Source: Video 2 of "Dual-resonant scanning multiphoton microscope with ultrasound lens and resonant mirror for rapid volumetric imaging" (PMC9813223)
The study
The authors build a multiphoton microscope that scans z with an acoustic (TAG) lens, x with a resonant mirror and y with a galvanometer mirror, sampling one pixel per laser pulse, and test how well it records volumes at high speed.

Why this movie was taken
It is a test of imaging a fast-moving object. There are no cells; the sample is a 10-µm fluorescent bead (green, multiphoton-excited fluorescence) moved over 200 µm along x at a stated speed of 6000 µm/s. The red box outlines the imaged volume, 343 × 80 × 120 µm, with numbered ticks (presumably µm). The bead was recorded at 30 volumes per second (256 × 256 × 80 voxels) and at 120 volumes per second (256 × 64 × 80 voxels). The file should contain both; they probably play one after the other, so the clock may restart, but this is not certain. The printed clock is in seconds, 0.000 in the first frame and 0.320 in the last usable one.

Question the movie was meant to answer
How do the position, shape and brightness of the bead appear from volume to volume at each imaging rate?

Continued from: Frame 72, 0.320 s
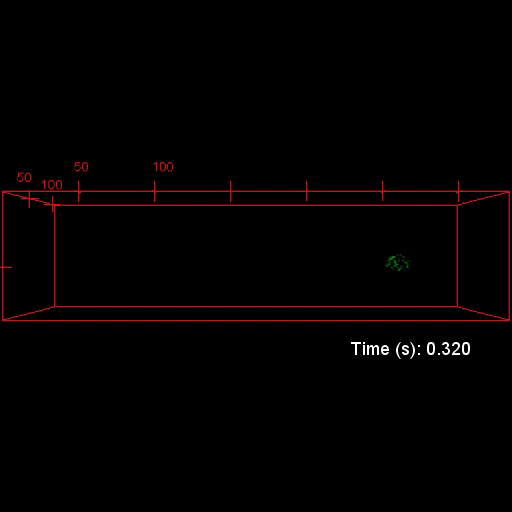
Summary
The system is a non-living 10-µm fluorescent bead, carried by what is probably a motorised stage. It emits only where the multiphoton focus samples it, so each volume is built from points recorded at different moments. A title card opens the first recording (30 volumes per second), which starts with the bead near one end. By the printed clock it accelerates, averages about 2000–2500 µm/s in its fastest step (0.064–0.096 s), slows by 0.160 s, creeps another 2–3 µm and holds until 0.320 s. Its image leans while it moves and is upright at rest. After a second card and a clock restart, the 120-volumes-per-second recording shows the same one-way move. The bead rests until about 0.080–0.088 s, accelerates to a similar peak around 0.144–0.176 s, brakes, and is nearly stopped by 0.232–0.240 s. Its image is sparser and its outline irregular even at rest. Travel is about 185–230 µm both times, with no reversal. In both recordings its signal drops during the move and largely recovers at rest.

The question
The movie answers this partly. Position is clear: at 30 volumes per second the bead crosses in five large steps (0.000–0.160 s), whereas at 120 about twenty small steps resolve its acceleration and braking (0.088–0.240 s). Shape is less clear. At 30, the bead stays fairly filled but leans by 5–9 µm at 0.064–0.128 s. The lean reverses every volume, and its size fits speeds near 1500–1900 µm/s, so motion during alternating y sweeps explains it well. At 120, the bead appears as clumps or arms (0.144–0.168 s), and leans of similar size at rest (0.240–0.280 s) show that motion is not the main cause. Brightness is not constant. At 30, the projected signal falls by about a third at 0.064–0.096 s; at 120 it runs about a fifth to a half below the resting level from 0.136 to 0.216 s, then jumps back at 0.224 s. Individual specks stay about as bright, so fewer points are being caught. Performance at 6000 µm/s is not shown, because the clock gives less than half that.

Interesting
None of these is biological, but each would affect measurements on cells.

1. The bead peaks near 2000–2500 µm/s in both recordings. The stage probably never reached 6000 µm/s within 200 µm. I am fairly confident, because the lean gives a similar speed, but a timing error shared by the recordings would escape notice. Stage encoder readings or a longer run would test this.

2. The bead also shifts about 9–11 µm in y during both moves, in proportion to its x travel. Its path is probably tilted about 3° from the x scan axis. The shift is clear, its cause less so; depth change alone is unlikely, because the bead crosses the view's vertical centre. Rotating the sample or measuring each axis would separate stage tilt from scan skew.

3. At 120, the bead can look hollow or V-shaped (0.168 s) and lose up to half its signal (0.144 s). In a flowing cell, that could pass for internal structure, deformation or a dye change. Uneven sampling is the likely cause: in the paper's other movie, single volumes of stationary brain tissue light only about a tenth of a bright structure, which fills in after 100 are accumulated. Whether speed or field position lowers the count here is open, since the fast part of the move is also mid-field. Parking the bead at several positions, and plotting the sampled voxels, would test it.

4. At rest before the 120-per-second move, the bead's y position alternates by about 0.6–0.8 µm between volumes, probably because opposite y sweeps are slightly misaligned. Uncorrected, this could pass for a fast vibration. Analysing alternate volumes separately would test it.

